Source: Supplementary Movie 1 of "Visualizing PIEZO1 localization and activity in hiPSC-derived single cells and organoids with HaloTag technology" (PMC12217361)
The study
The authors edited human induced pluripotent stem cells (WTC-11 line) so that both copies of the gene for PIEZO1, a mechanically activated ion channel, carry a HaloTag at the channel's C-terminus. They differentiate these cells into several cell types, add dyes that bind the HaloTag, and image where the channel is and when it is active.

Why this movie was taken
It is part of the basic description of labelling in differentiated cells; companion movies show a keratinocyte and a neural stem cell. It shows one live endothelial cell derived from the edited stem cells, with no stimulus described. Single panel, greyscale: the signal is JF646 HaloTag ligand, a dye that does not report calcium, marking PIEZO1-HaloTag. TIRF microscopy at 37 °C, which shows mainly the part of the cell close to the glass. Acquired at 10 frames per second for 2 min; the file has 360 frames, so about 0.33 s apart if evenly sampled. Clock in min:s; scale bar 10 µm.

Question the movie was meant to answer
How is labelled PIEZO1 distributed in a living endothelial cell, and does its position change over time?

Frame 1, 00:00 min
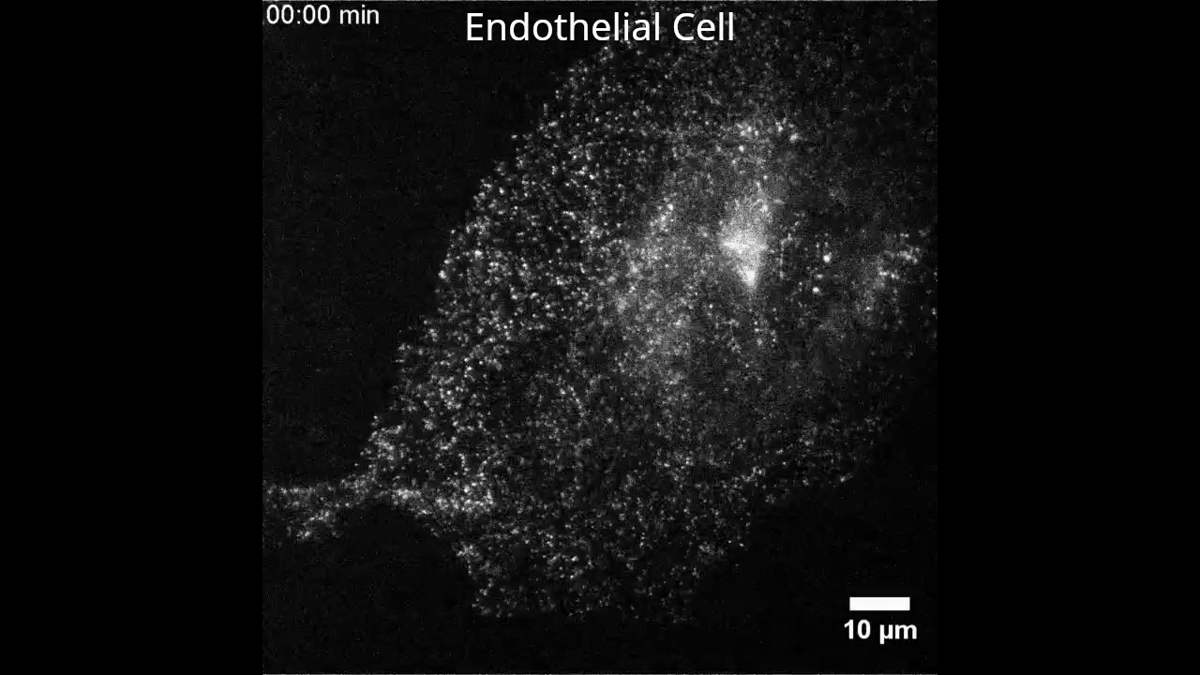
This endothelial cell carries PIEZO1, a trimeric channel whose curved blades sit in the plasma membrane. Membrane tension flattens and opens it, letting in cations including calcium; in blood vessels this is one way endothelium senses flow. Each subunit bears a HaloTag at its cytosolic C-terminus, so a fully labelled channel carries three JF646 molecules. The dye reports where PIEZO1 is, not whether it is open, and the movie asks whether channels stay put or move in an unstimulated cell.

The cell is widely spread and extends a narrow process, or meets a neighbour's, at one corner. PIEZO1 lies in well over a thousand separate puncta over the adherent surface, neighbours typically about 1.2 µm apart, rather than in a continuous sheet or a few large plaques. The bare glass beside the thin margin carries none, so the puncta belong to the cell. They are crisp and dense in the thin margin along one side and in the process, while a few line up in a short arc within the cell body. Each could be a single trimer, a small cluster or a vesicle just above the membrane; spot size cannot tell, being set by diffraction.

Toward the cell centre, a hazy signal with one compact bright patch probably reflects PIEZO1 in perinuclear secretory or endolysosomal compartments, though thicker cytoplasm, autofluorescence or unbound dye could contribute. Mobility cannot be judged from one frame.

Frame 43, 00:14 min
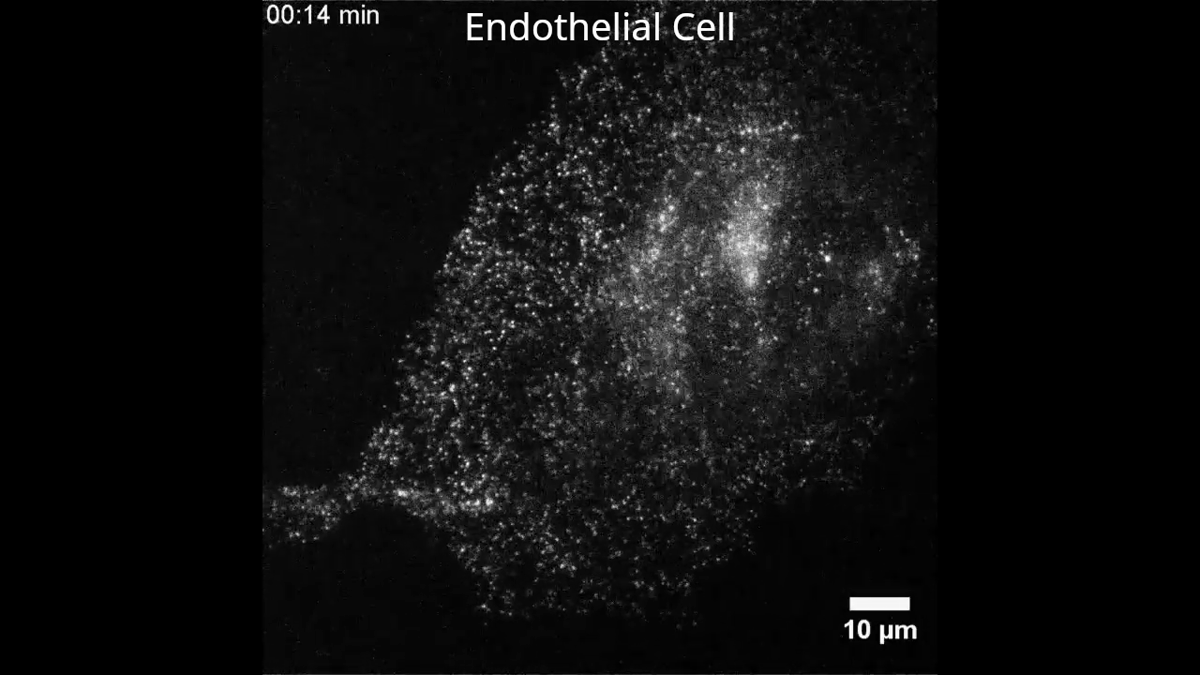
PIEZO1 is mobile in this resting cell: over 14 s the fine arrangement of puncta along the thin margin and across the cell body is largely redrawn, while the cell outline and narrow process barely change. The reshuffling therefore does not come from the cell moving as a whole. Followed from view to view, a third of a second apart, puncta wander with no shared direction at an apparent 0.03 to 0.04 µm²/s, roughly half the 0.067 µm²/s reported for PIEZO1 in mouse neural progenitors (PMC6685976). Lateral diffusion in the plasma membrane is the likeliest cause; vesicle traffic and dye blinking could contribute.

Not all channels are equally mobile. About a quarter of the puncta that can be followed for 5 s stay within the spread expected of a fixed spot, and they lie in the margin and body as well as centrally; slow puncta are easier to follow, so this share is an upper guide. Two bright puncta beside the central patch, a short row just beyond it and a streak at the haze edge all keep their places, perhaps as tethered clusters, adhesion-associated channels or docked vesicles. The earlier arc of puncta loses its shape within about 4 s, so it was probably a chance or short-lived alignment.

The central patch dims by about a tenth, as does the margin, which bleaching explains; it does not demonstrate PIEZO1 export.

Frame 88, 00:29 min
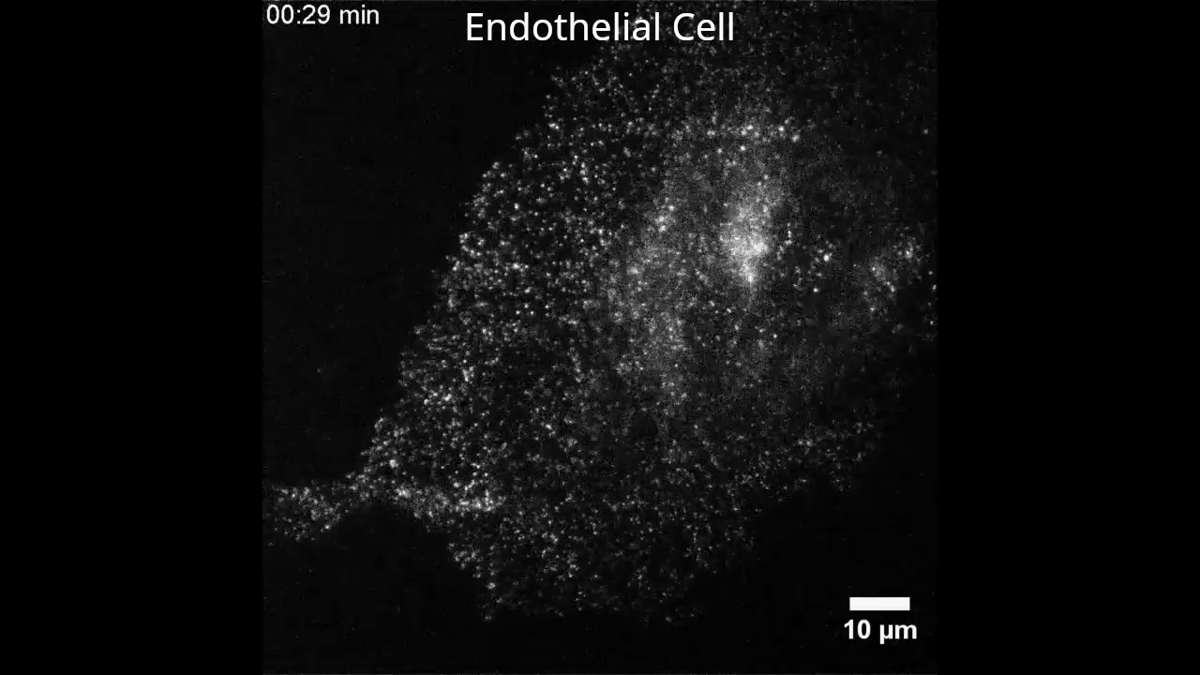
PIEZO1 keeps redistributing locally while its cell-wide pattern holds, as expected if channels diffuse within a membrane population near steady state. Over these 15 s, puncta in the thin margin rearrange again, yet they remain about as dense there, and the cell edge and narrow process barely shift. No wave, directed flow or new large cluster appears; followed puncta still show no net displacement. At the 0.067 µm²/s reported for PIEZO1 in mouse neural progenitors (PMC6685976), a channel moves about as far as the spacing between puncta in roughly five seconds, so neighbours readily swap places. Exchange with vesicles may add to this.

The less mobile fraction also persists. Both puncta near the central patch hold their positions at almost undiminished brightness, the streak at the haze edge keeps its site, and the row just beyond the patch endures. Around a hundred puncta spread over the cell keep within about 0.2 µm throughout the interval. This suggests local confinement at many sites, perhaps by cytoskeleton or adhesions, which are unlabelled here.

The central patch as a whole dims by a few per cent more, in step with the margin, so there is no sign of net export. A compact spot on its flank does the opposite and brightens by about half from the opening level, so a compartment there has probably moved closer to the glass or gained PIEZO1.

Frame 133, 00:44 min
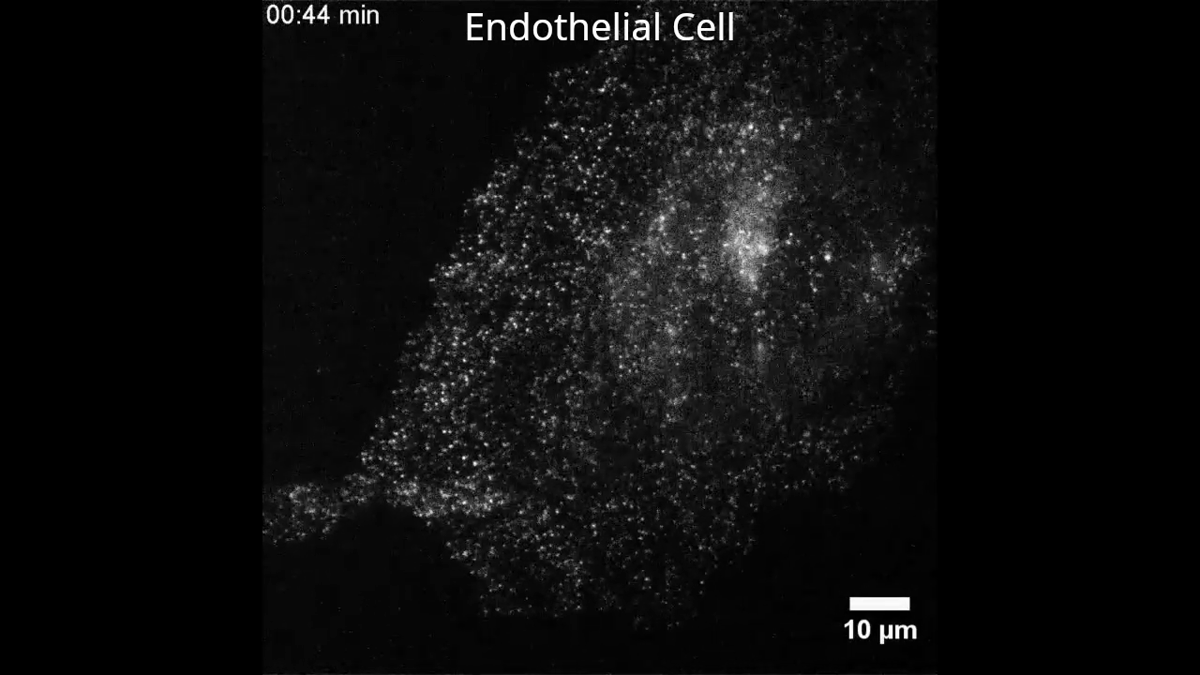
The mobile PIEZO1 population keeps mixing without any net shift across the cell. Within two to three seconds more than half of the puncta no longer have a counterpart in the same place, yet the margin and process stay densely populated and the cell edge barely moves. This speed fits lateral diffusion in the membrane better than vesicle delivery alone, though blinking and crossing paths make some individual links uncertain.

The slower fraction remains in place. Most puncta of the row beyond the central patch keep their positions, but one of its brighter members disappears soon after the interval begins and does not return here; release, bleaching or a vesicle leaving the membrane would all look like this. The streak at the haze edge keeps its site and its brightest puncta, standing out more as the haze around it fades. Beside the patch one bright punctum is steady, while its partner flickers about a quarter dimmer for a second or two and has otherwise not faded much. These held sites are therefore lasting on the scale of tens of seconds, with small changes in occupancy or dye emission.

The perinuclear patch dims by about a tenth, which bleaching could explain, while the compact spot on its flank stays bright. There is still no sign of net export.

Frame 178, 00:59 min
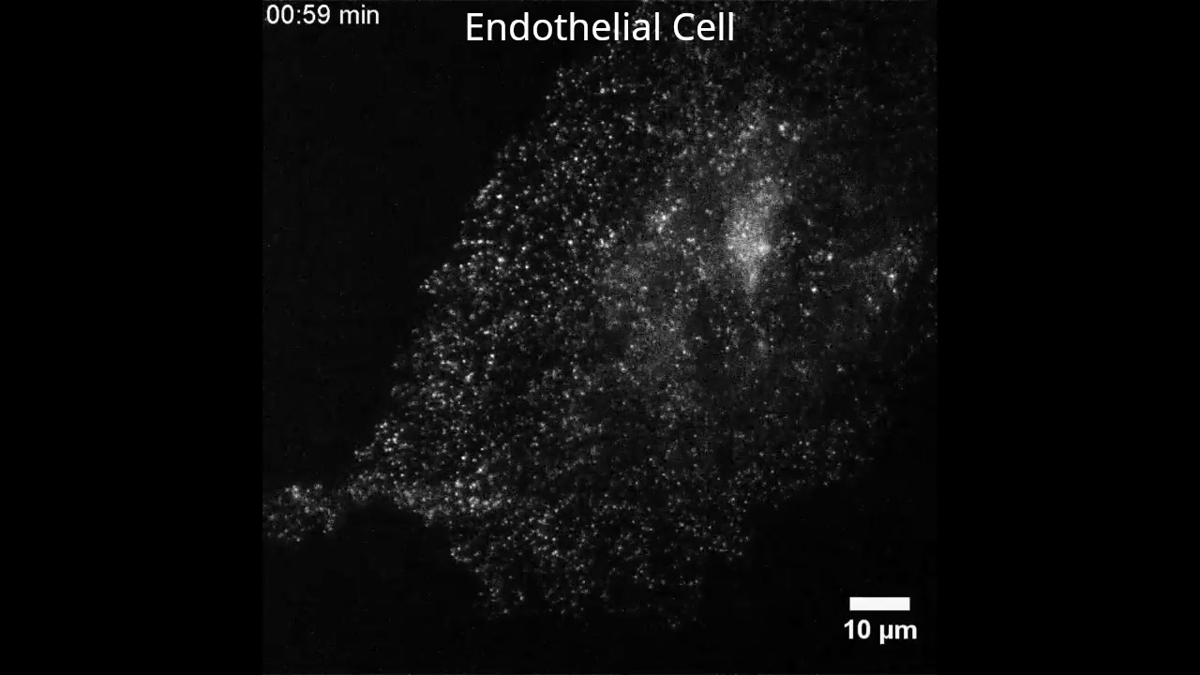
PIEZO1 stays in the same dynamic steady state: channels in the thin margin and cell body reshuffle every few seconds, while the margin, process and cell outline are largely preserved. Every broad region is dimmer than at the start, the haze most (by about 40%), the margin by about 30% and the process and broad lobe by about 20%. None of them gains at another's expense, which argues against slow directed transport or polarised accumulation in this resting cell; uneven illumination and bleaching are the simplest explanation.

Held sites resist this decline. The bright group at the haze edge nearest the thin margin, present since the start as the streak, keeps its place and peak brightness although its internal arrangement shifts. Channels may be corralled there by cytoskeleton or adhesions, or the group may be a cluster of vesicles near the membrane. Beside the central patch, one slow punctum dips to about half its brightness around 00:54 and then recovers fully, while the other dims only slightly. That reversal cannot be bleaching; blinking, axial movement or channel exchange could explain it.

The patch as a whole keeps dimming, but the compact spot on its flank is now nearly twice as bright as at the opening. A PIEZO1-containing compartment has therefore gathered material or settled closer to the glass.

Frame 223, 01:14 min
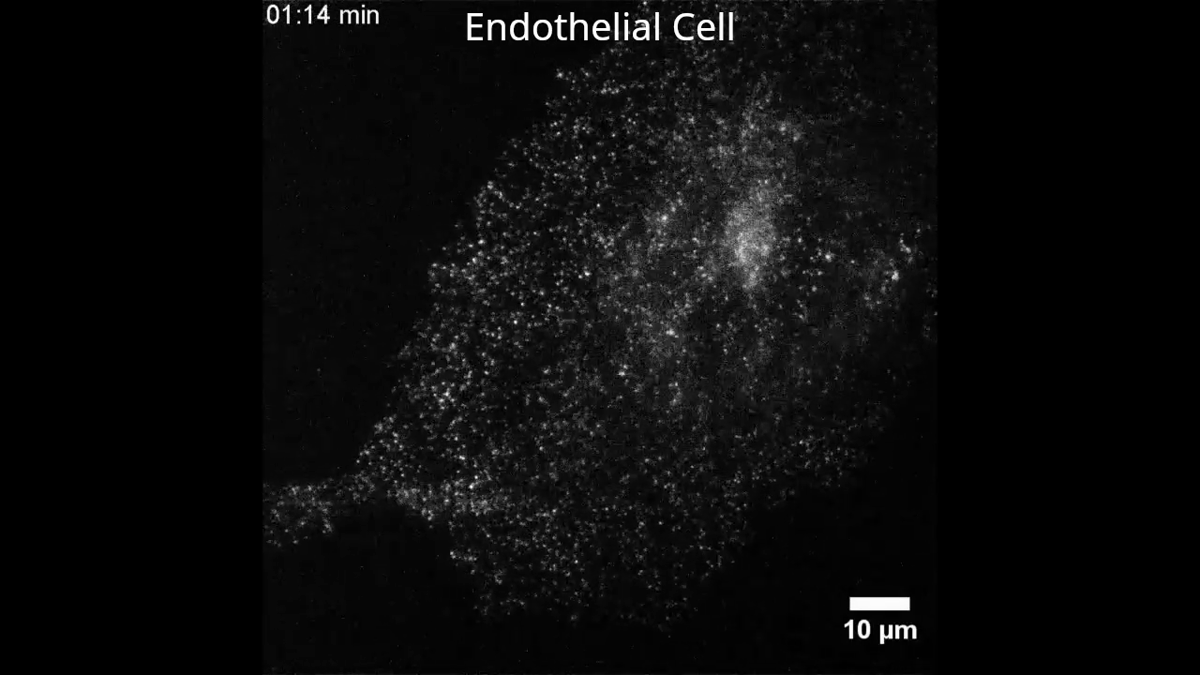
PIEZO1 is still redistributing without net relocation, while the steady loss of signal that began at the start continues. Puncta keep rearranging within seconds in the thin margin and cell body, and the cell edge and process hold nearly the same outline, apart from local shifts of a micrometre or two. The margin is now about a third dimmer than at the opening and the haze half as bright. With no matching gain in any broad region, JF646 bleaching is the simplest reading; a small focus change or some internalisation could add to it, so this is not evidence that the cell is losing channels.

The slower sites outlast this fading. The group at the haze edge rearranges but keeps its peak brightness, and both puncta beside the central patch keep their places while their relative brightness shifts. A denser group also occupies a slight corner of the cell edge. Continued occupancy of fixed sites supports local confinement or docking, with blinking or exchange altering brightness.

The perinuclear patch also persists, but the compact spot on its flank, bright until about 01:09, loses roughly 40% of its brightness within some five seconds. That is far faster than the bleaching around it, so a compartment has probably moved slightly away from the glass; secretion need not be involved.

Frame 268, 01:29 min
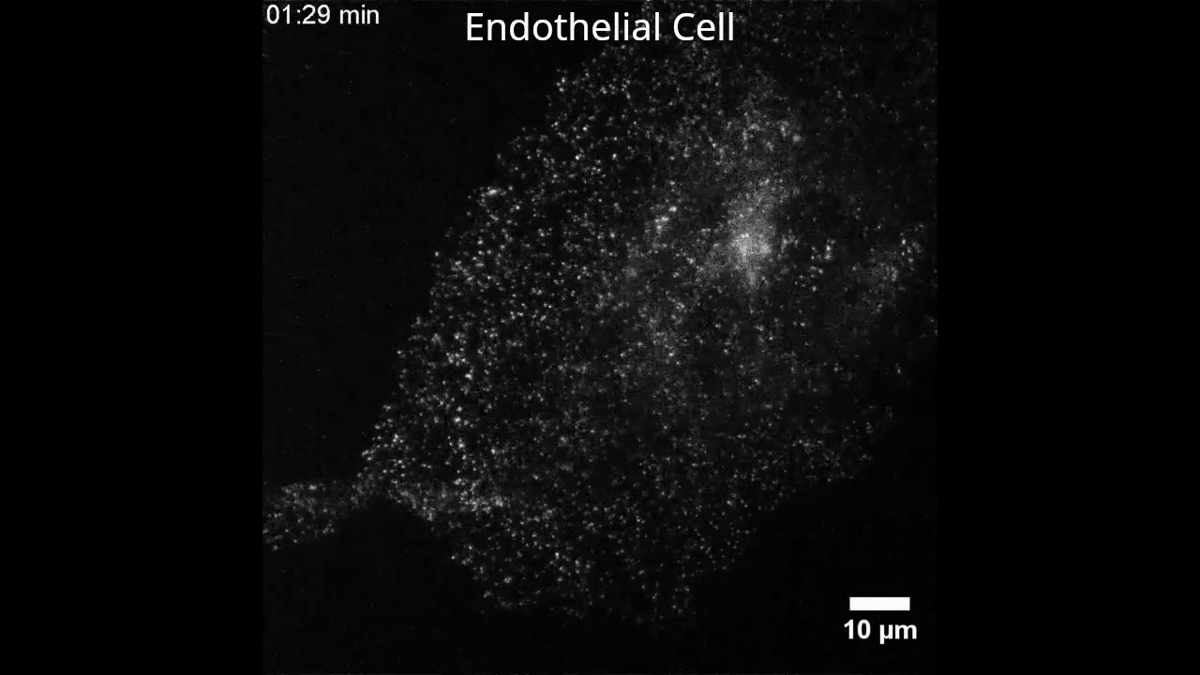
PIEZO1 continues to mix locally without net relocation, and the persistent sites now stand out more against a sparser background. Channels in the thin margin and cell body rearrange every few seconds, while the cell edge and process stay put. The haze between margin and perinuclear patch thins further, with no matching gain elsewhere, so bleaching remains the simplest reading.

The group at the haze edge does not simply fade: after looking diffuse, it condenses over the last five seconds or so into a short row of bright puncta. Bleaching alone cannot do this, so channels or PIEZO1-carrying vesicles probably gather there, or move closer to the glass. A second small group persists at a slight corner of the cell edge, perhaps held by an adhesion or concentrated in a membrane fold.

The perinuclear patch regains a compact bright spot, so its earlier blurring was not permanent loss. A compartment shifting slightly towards and away from the glass fits better than secretion.

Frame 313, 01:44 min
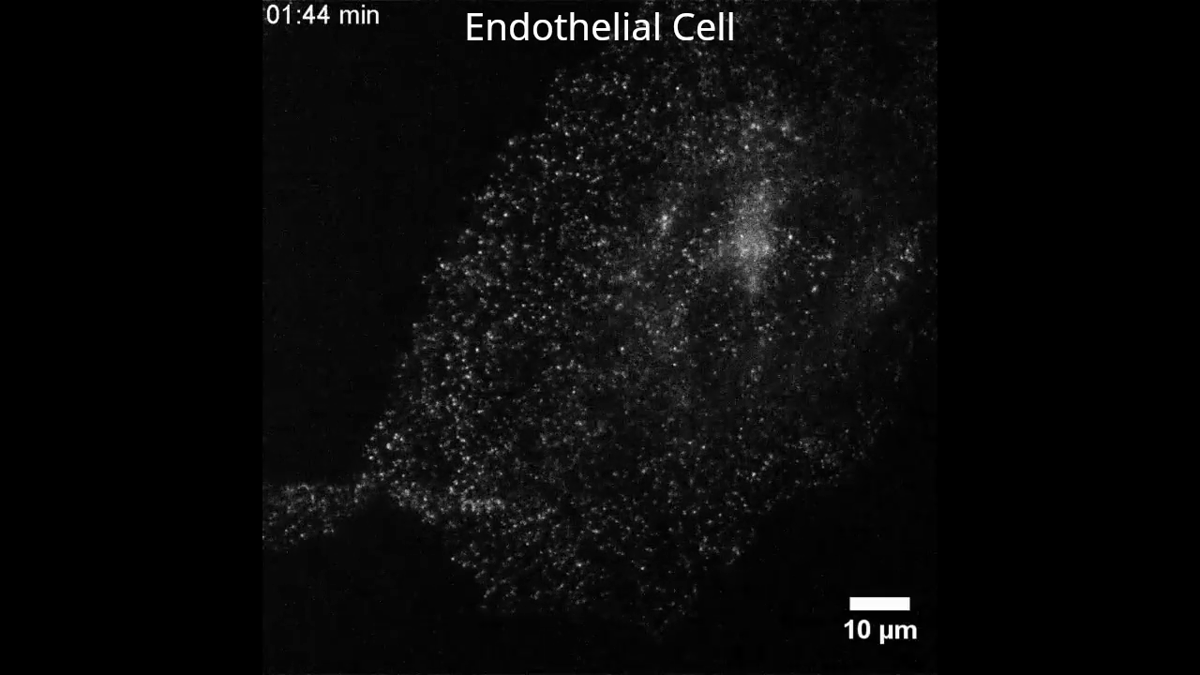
PIEZO1 remains mobile and locally mixed, with no net relocation, and this interval shows that its slower sites differ in how long they last. The group at the haze edge keeps its place but alternates between a short row and a tighter cluster, ending with fewer bright puncta. A fixed site with changing occupants fits temporary corralling or vesicle docking better than one rigid channel cluster. The group at the corner of the cell edge, conspicuous for about a minute, largely disperses from about 01:40, so any hold there was temporary.

PIEZO1 also stays dense in a narrow band where the process joins the cell body, about twice as bright as the neighbouring margin, even as individual puncta change. Membrane folding or overlap with a neighbouring cell could put more membrane there, as could local retention; without a membrane marker these cannot be separated.

The perinuclear patch persists, and the compact spot that had returned on its flank holds for most of the interval before weakening near the end. This supports reversible movement of an internal compartment over secretion. Puncta and haze dim slightly overall, consistent with continued bleaching.

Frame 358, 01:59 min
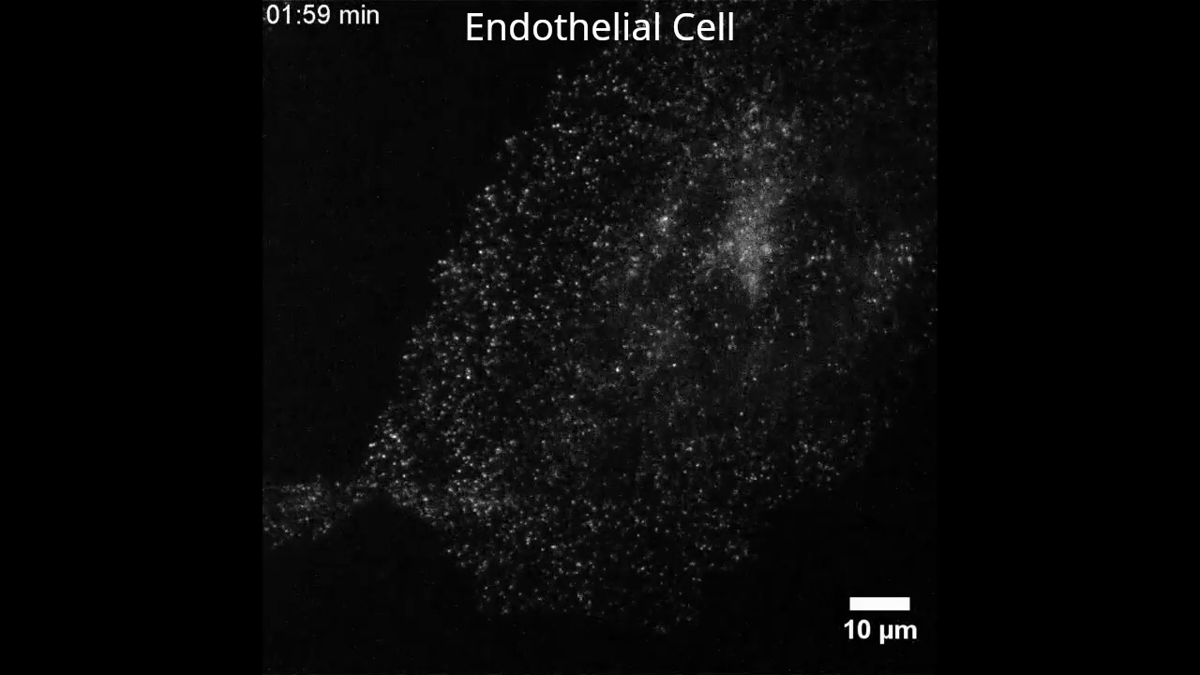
PIEZO1 ends the two minutes in the same regime: most channels keep mixing within seconds, while the cell edge, process and overall distribution barely change. Held channels are not confined to the haze. Well over a hundred puncta, spread over the margin, body and lobe, keep within about 0.2 µm throughout these 15 s. One bright punctum in the thin margin has held its site since the start without dimming, while the margin around it has lost more than half its signal. A tethered cluster that exchanges or gains channels would behave this way, but so would a bright particle stuck to the membrane or glass.

The group at the haze edge keeps its site but ends as one main bright spot with fainter companions, again suggesting a lasting site with changing occupants. The dense band where the process joins the body keeps about twice the margin's brightness, so its enrichment lasts the whole recording. The perinuclear patch is diffuse and somewhat dimmer.

Over the whole movie, PIEZO1 in this unstimulated cell is dispersed and largely mobile, with a substantial slower minority and no net relocation. Tracking in mouse fibroblasts and liver endothelial cells likewise separates mobile and immobile PIEZO1 (PMC12820997). Whether mobile and held channels differ in activity here cannot be told, because JF646 reports position only.

